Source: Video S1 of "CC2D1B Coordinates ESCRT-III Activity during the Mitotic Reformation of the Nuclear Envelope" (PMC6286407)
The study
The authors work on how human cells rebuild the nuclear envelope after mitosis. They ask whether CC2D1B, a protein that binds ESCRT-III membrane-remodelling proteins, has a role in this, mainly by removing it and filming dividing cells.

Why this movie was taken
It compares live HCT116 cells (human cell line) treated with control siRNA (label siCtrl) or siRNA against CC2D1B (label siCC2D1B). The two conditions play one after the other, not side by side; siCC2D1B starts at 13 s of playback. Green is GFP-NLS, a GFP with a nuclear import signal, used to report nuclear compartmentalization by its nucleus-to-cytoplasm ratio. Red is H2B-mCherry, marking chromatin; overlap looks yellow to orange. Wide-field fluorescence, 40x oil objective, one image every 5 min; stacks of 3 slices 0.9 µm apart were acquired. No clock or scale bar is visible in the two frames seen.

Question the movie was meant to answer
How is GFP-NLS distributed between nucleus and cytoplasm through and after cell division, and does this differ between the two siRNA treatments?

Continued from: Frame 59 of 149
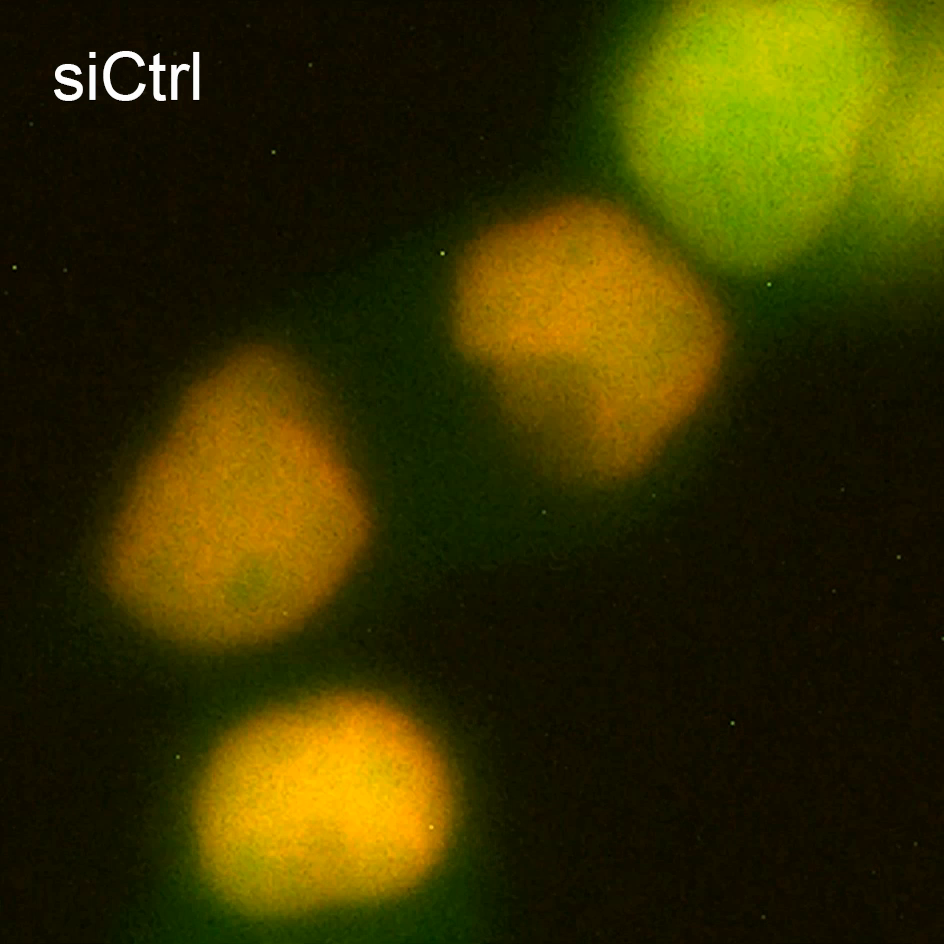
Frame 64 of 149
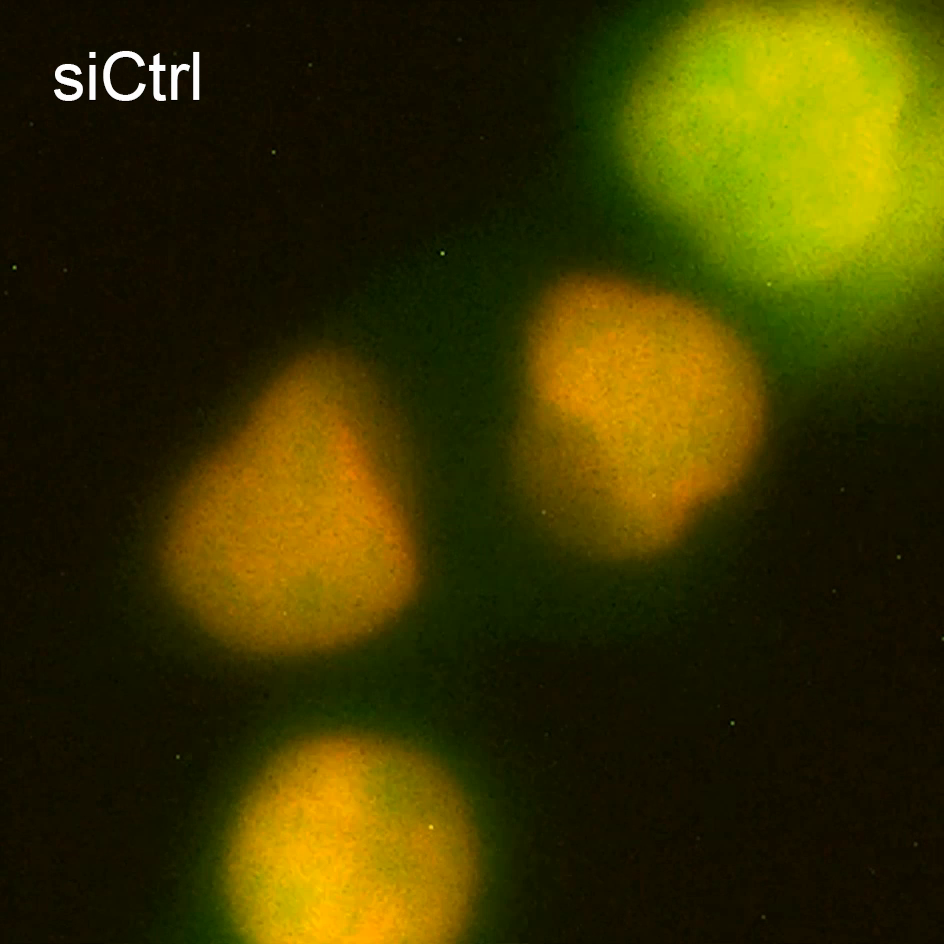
The control daughters keep their nuclear compartments about 4 h after anaphase, if each movie frame is one time point. GFP-NLS stays in both nuclei over a faint, steady cytoplasm, so the balance between import and leakage looks close to a plateau.

Mechanical reshaping continues without visible loss of the seal. In the daughter nearer the bright neighbour, the dim lobe persists for the whole 25 min and travels with the nucleus, which supports a lasting thin or out-of-focus region rather than a transient rupture. A second, shallow indentation appears on its far side from about frame 62, and the sister goes from pear-shaped to nearly triangular. H2B-mCherry is stronger along the new indentation and along the sister's inward-facing edge, probably because folded nuclear margins or peripheral chromatin are seen edge-on. Cytoskeletal forces from the moving cells could produce these folds.

The formerly late-mitotic cell rounds its nucleus and shifts partly out of view, still retaining GFP-NLS.

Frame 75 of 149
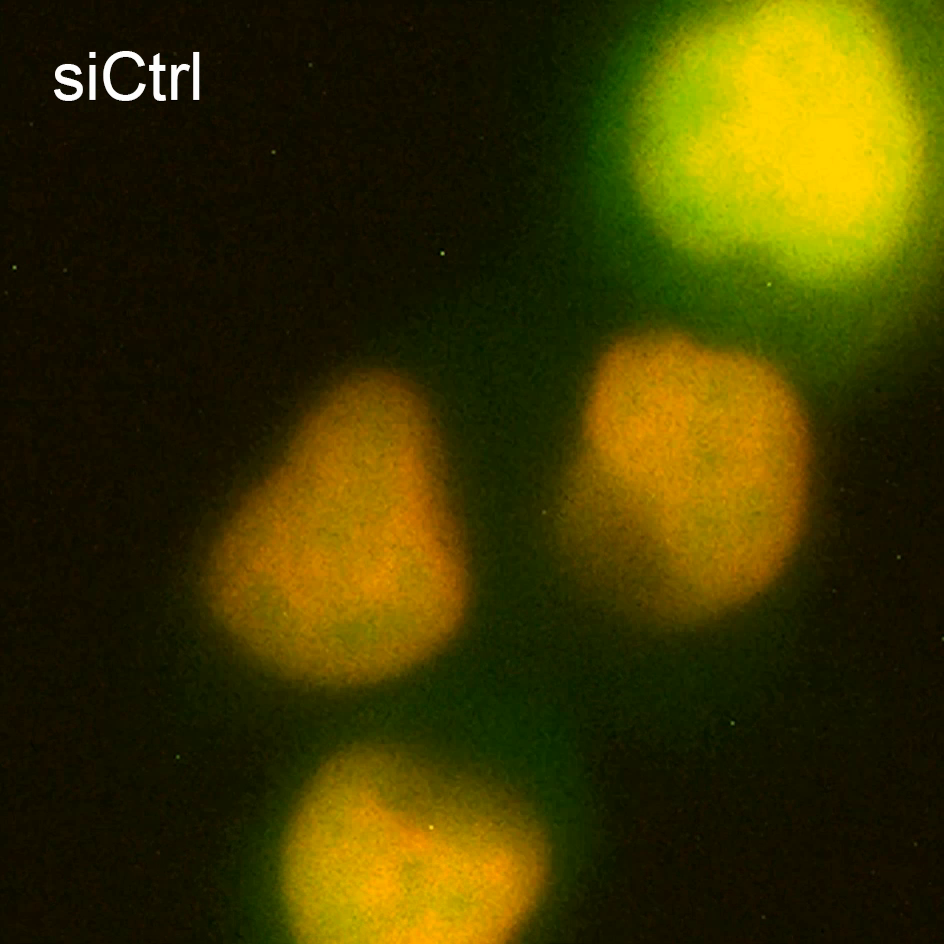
The control daughters keep GFP-NLS nuclear about 5 h after anaphase, if each movie frame is one time point, so import and leakage remain near balance while the nuclei continue to be reshaped. In the daughter nearer the bright neighbour, the second indentation disappears almost at once, by frame 66, and another shallow one later forms facing the neighbour. Its dim lobe persists, so this nucleus carries one stable fold or thin region plus short-lived dents, probably from shifting cytoskeletal forces. The sister stays triangular, with H2B-poor, GFP-containing patches near its base that fit nucleoli.

The formerly late-mitotic cell now develops a similar dim, H2B-poor region from frame 66, sharpening into a notch by frame 75. GFP-NLS stays concentrated in the rest of that nucleus; the faint haze beside the notch is probably its cytoplasm, not a rupture.

In the bright neighbour, H2B-mCherry rises strongly over one side. Overlapping nuclei or a focus change could explain this; no condensed chromosomes are resolved.

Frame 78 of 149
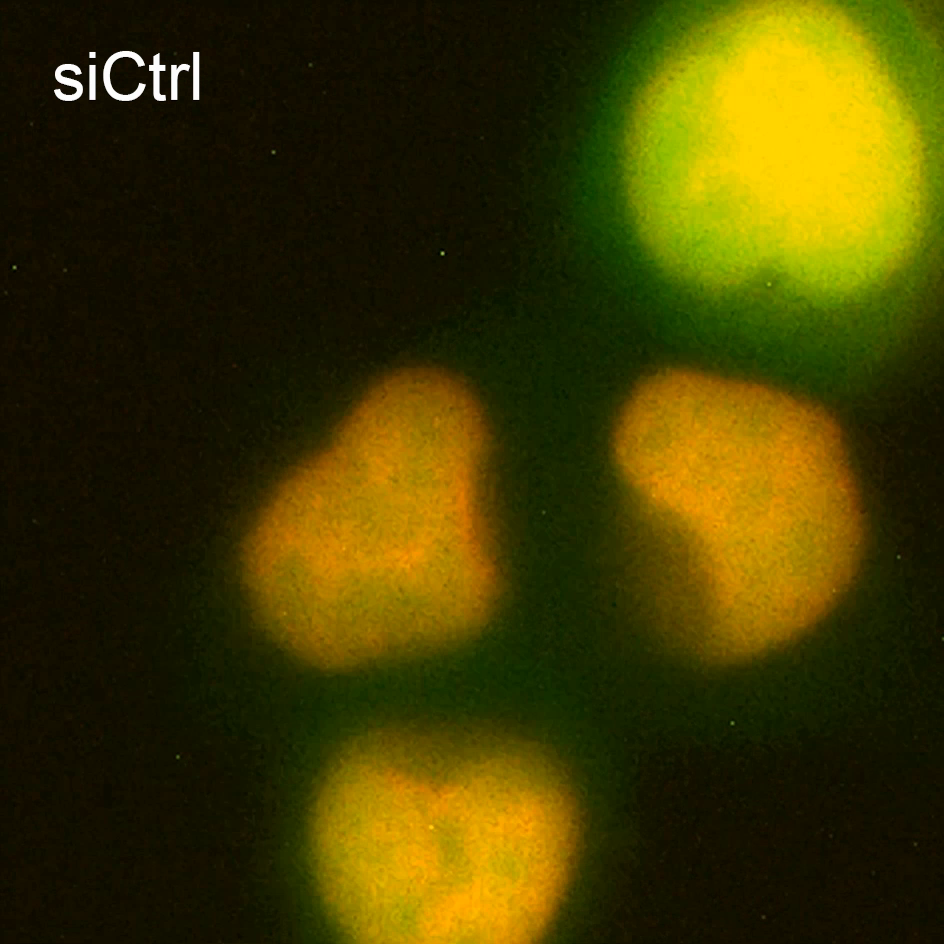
The control daughters still hold GFP-NLS in their nuclei a little over 5 h after anaphase, if each movie frame is one time point, while the nuclei bend further. In the daughter nearer the bright neighbour, the dent facing that neighbour flattens, and the margin beside the dim lobe turns from blurred to a sharp, concave edge by frame 78, giving a bean shape. The lobe fades in H2B and GFP-NLS together with no new haze in the cytoplasm, so this part of the nucleus is probably thinning, folding or tilting out of focus rather than leaking.

The sister's inner side also becomes concave, with H2B-mCherry stronger along it, as expected if a folded margin is seen edge-on. The formerly late-mitotic cell's notch shifts toward the middle, making its nucleus heart-shaped. Dents this mobile fit shifting cytoskeletal forces on intact envelopes.

The bright neighbour's H2B-rich region broadens without resolved chromosomes, so overlapping nuclei or focus still explain it better than mitotic entry.

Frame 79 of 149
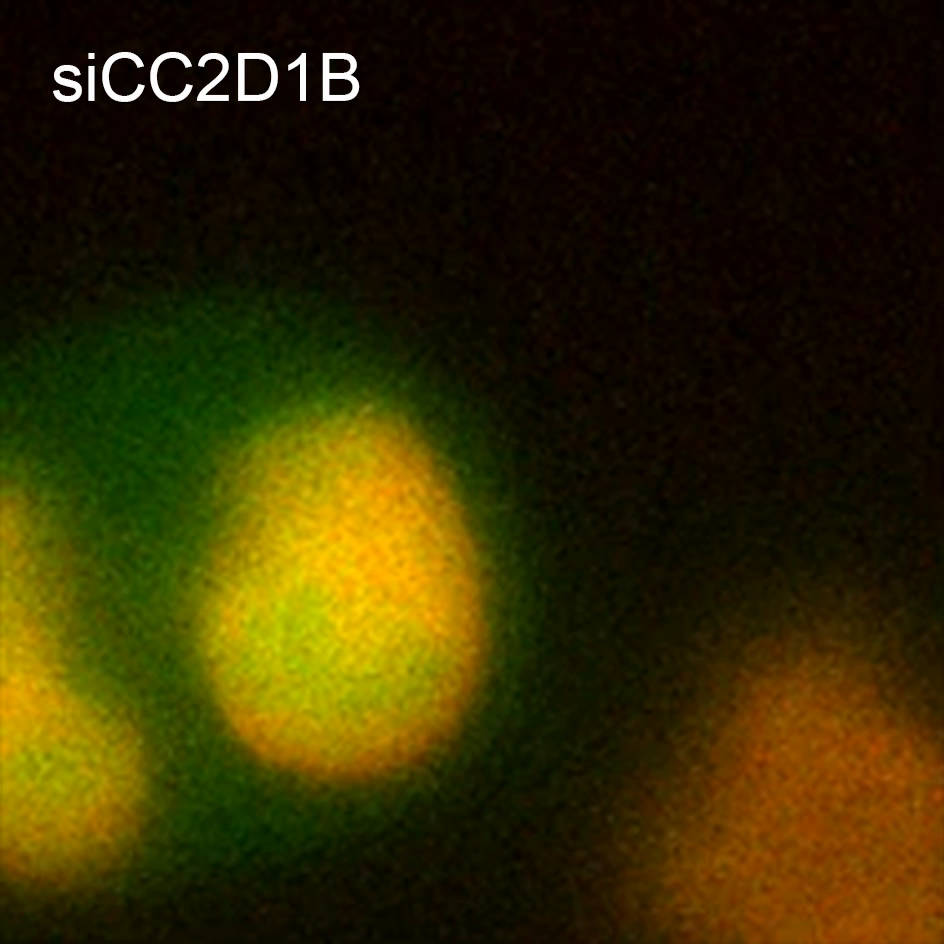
The movie now switches to different cells, treated with CC2D1B siRNA, so nothing here continues from the control daughters. The central cell is in interphase and still separates nucleus from cytoplasm. GFP-NLS is concentrated with H2B-mCherry in a smooth oval nucleus, so import outpaces leakage even under this treatment. An H2B-poor patch that keeps its GFP-NLS is probably a nucleolus, and no condensed chromosomes are visible.

The surrounding cytoplasm carries a clear haze of reporter, but the nucleus is also brighter, and part of the haze is out-of-focus nuclear light. Allowing for that, the nucleus holds roughly four times the cytoplasmic signal, only modestly below the control mother cell before its division. A slightly leakier envelope, cell thickness or measurement error could each explain so small a difference. One neighbour, partly out of view, has an indented nucleus that also holds reporter; the other is blurred and shows little GFP-NLS in either compartment, which fits low expression better than leakage.

A nucleus sealed before CC2D1B was depleted could look normal, and the knockdown level is not visible, so the informative test is how the envelope reseals after the next division.

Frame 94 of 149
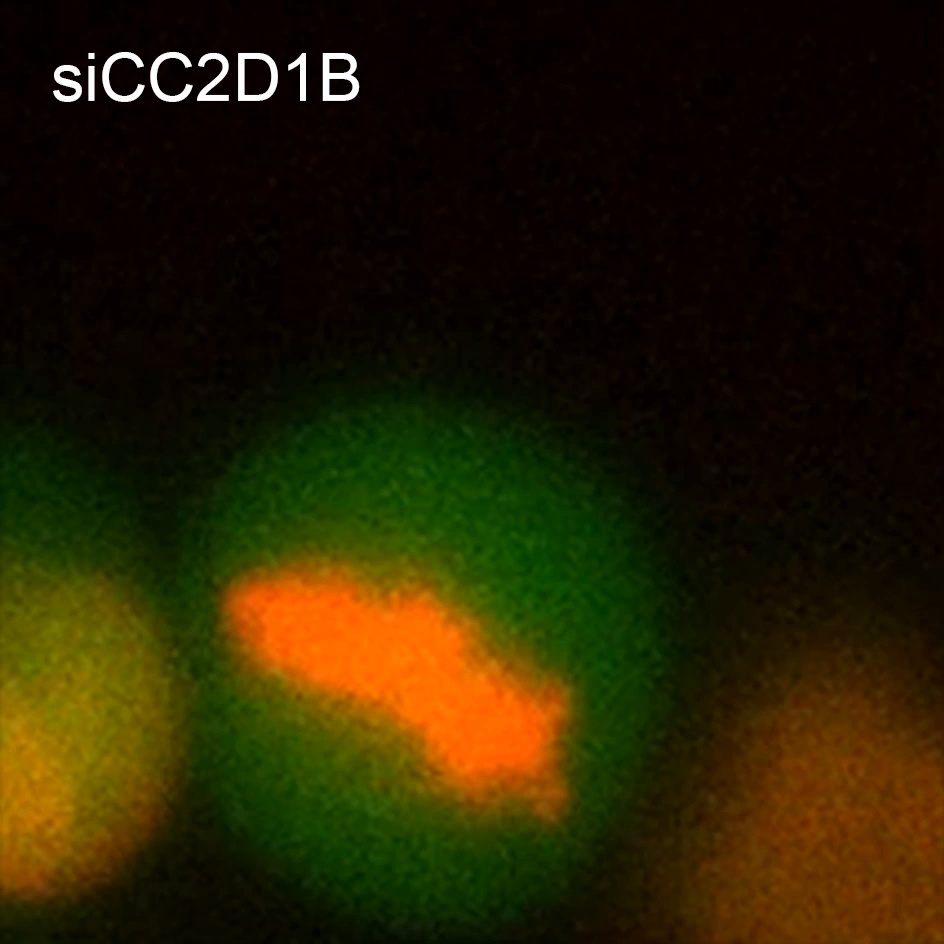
The CC2D1B-depleted cell has entered mitosis, opened its nuclear envelope and gathered its chromosomes into a metaphase plate, creating the resealing test this movie needs. The cell rounds up while its nucleus still holds GFP-NLS, with an indented, dimmer side facing the cell's interior. By frame 89, H2B-mCherry strengthens and the reporter becomes less prominent beside it, probably early condensation, perhaps with leakage starting. By frame 90 the chromatin is coarsely condensed and GFP-NLS is nearly even through the cell, so the barrier opens within about 5 min if each movie frame is one time point.

Over the next 20 min the condensed chromosomes form a ragged clump and then a bar with uneven edges and a small projection at one end, so a few chromosomes may still be aligning. This pace resembles the control, which went from an open envelope at frames 10–11 to a compact plate at frame 15, so CC2D1B depletion causes no obvious block to envelope breakdown or congression here, although one cell per condition cannot exclude a subtle delay. The partly visible neighbour keeps an uncondensed nucleus containing reporter. Sister chromatids have not separated.

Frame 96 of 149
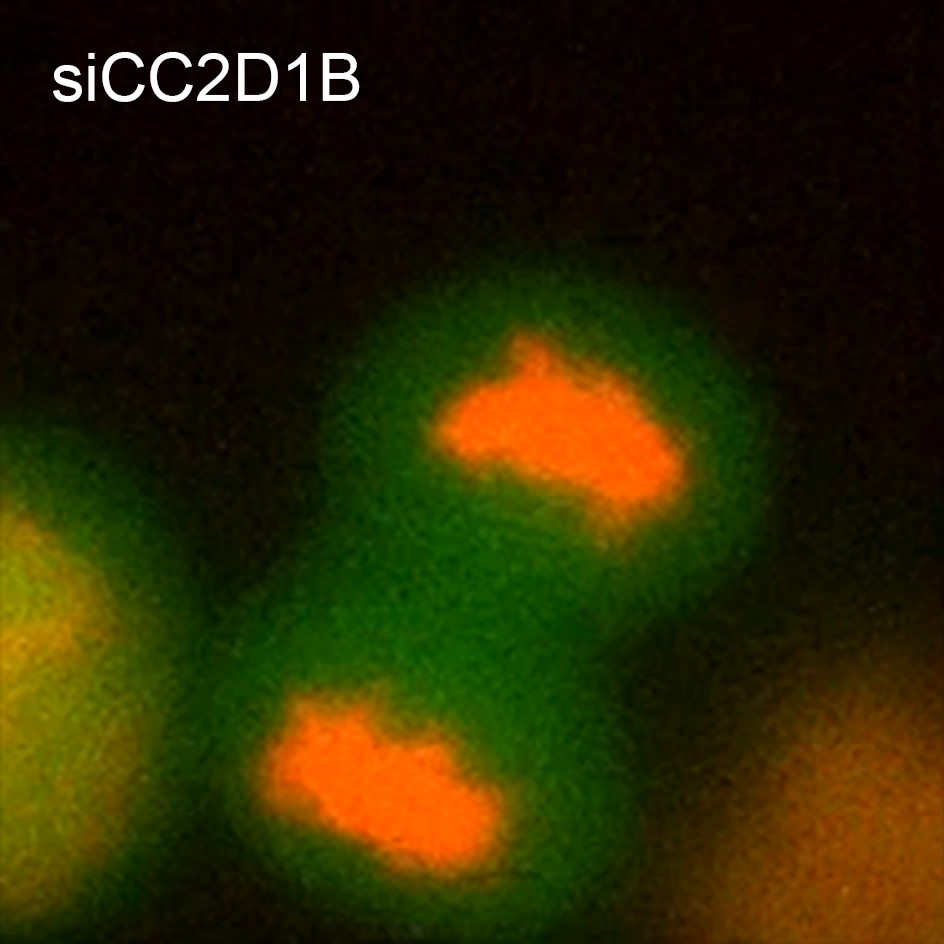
The CC2D1B-depleted cell has segregated its chromosomes and reached late anaphase, with the step between caught at frame 95. There H2B-mCherry forms a dimmer, clumpy ring of two thick arcs around a clearer centre, in a cell that is still round. Two readings fit. The ring is about as wide as the former plate is long, as expected if the plate has tipped to be seen nearly end-on. But the arcs lie roughly parallel to the former plate and are offset along nearly the axis on which the sisters later separate, as expected in early anaphase seen at a tilt. By frame 96, about 5 min later if each movie frame is one time point, two compact masses lie roughly a plate length apart.

Either way, envelope opening to late anaphase takes about 30 min, close to the control. No bridge or lagging chromosome is resolved at frame 96, so the segregation machinery works without obvious impairment. The trailing edges look ragged, as in the control; one mass also has a small poleward projection, perhaps an arm. The cell has elongated and narrowed at the waist, consistent with furrow ingression.

GFP-NLS fills both halves and the midzone without visible enrichment on chromatin, as expected before resealing. No control difference is therefore apparent yet, and the decisive stage is still ahead.

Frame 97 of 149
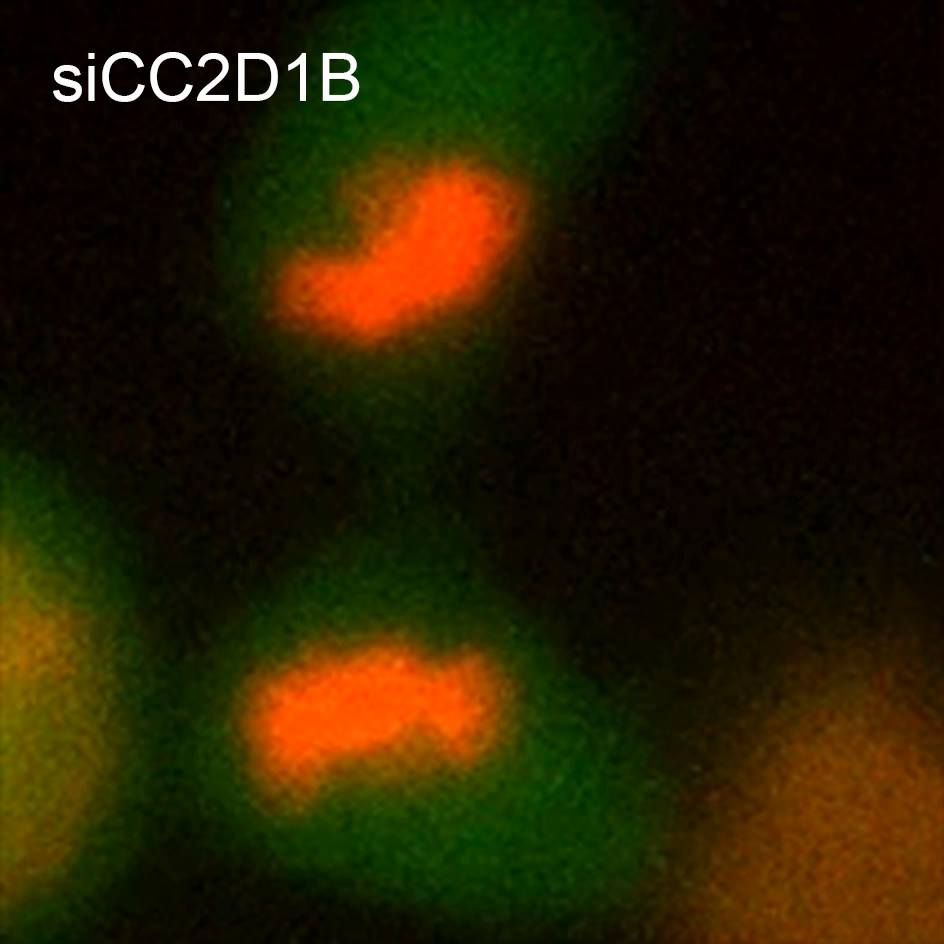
The CC2D1B-depleted cell has finished most of its furrowing and now forms two rounded daughters in telophase, about 5 min after late anaphase if each movie frame is one time point. GFP-NLS had filled the midzone but now leaves only a faint haze between the daughters, probably the narrow intercellular bridge, although blur could contribute and abscission cannot be judged. The daughters also swing relative to each other, turning the division axis and moving the chromatin masses slightly farther apart.

Both masses curve with their hollows toward the poles, perhaps around the centrosomes, as one control sister did. They stay compact, with no resolved bridge, and most of the visible cytoplasm now lies on their poleward sides.

GFP-NLS remains cytoplasmic. Its contribution over the chromatin falls rather than rises, so import has not visibly resumed. The control also lacked enrichment at this stage, so this does not yet indicate a resealing defect.

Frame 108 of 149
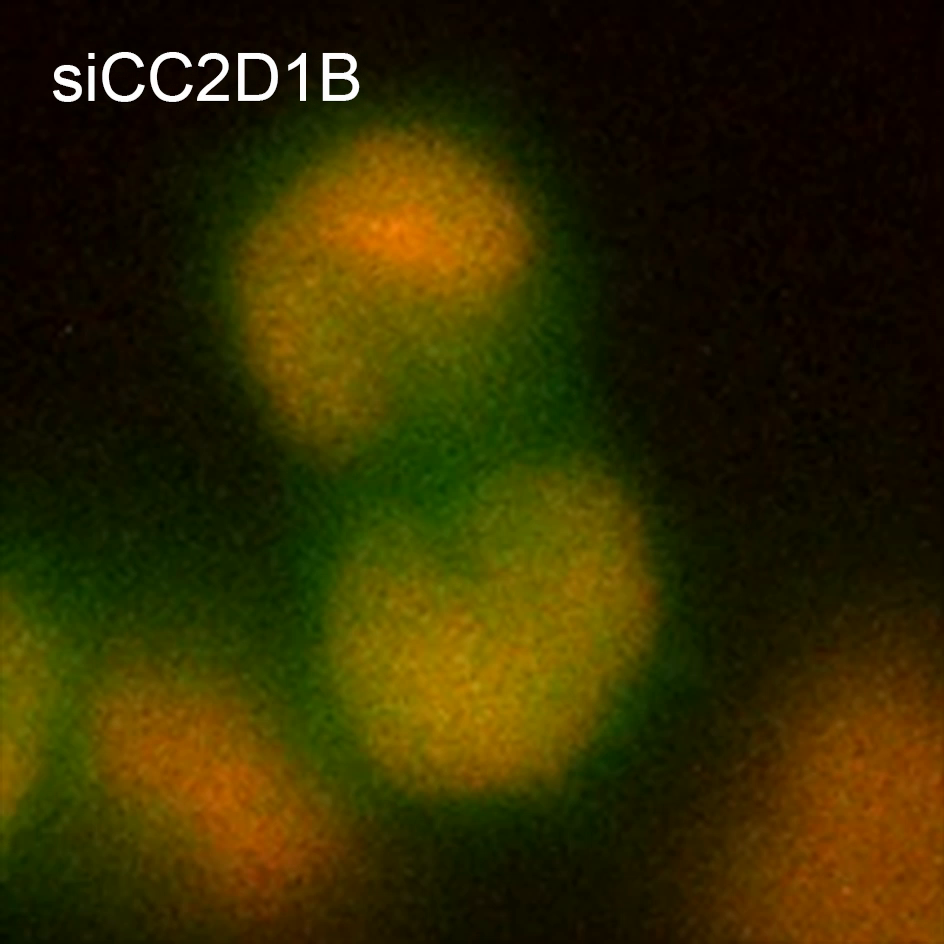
The CC2D1B-depleted daughters rebuild nuclei and begin to regain GFP-NLS, but slowly, about 1 h after late anaphase if each movie frame is one time point. Chromatin opens quickly: by frames 99–101 H2B-mCherry dims and broadens, so decondensation is not obviously delayed. GFP-NLS, however, stays almost even between nucleus and cytoplasm through about frame 102. It then rises relative to H2B, more clearly in the daughter with the heart-shaped nucleus, so the envelopes must be at least partly sealed.

The nuclear signal is still only about 1.5 times the cytoplasmic one, whereas the control daughters had reached about three times at this age. A ratio within one cell should not depend simply on how much reporter it expresses, and the pool between the nuclei carries little H2B light here, so most of it is probably real cytoplasmic GFP-NLS. Slow sealing, persistent holes or weak import would each fit; the rounded, thick daughters could lower the contrast somewhat.

One nucleus looks ring-like around a reporter-filled, H2B-poor centre, then becomes crescent-shaped; the other develops a notch facing its sister. Control daughters also indented, so shape alone does not reveal a defect.

The partly visible neighbour enters mitosis, with condensed chromosomes and dispersed GFP-NLS by frames 99–103. Blurred chromatin masses there later are probably its daughters.

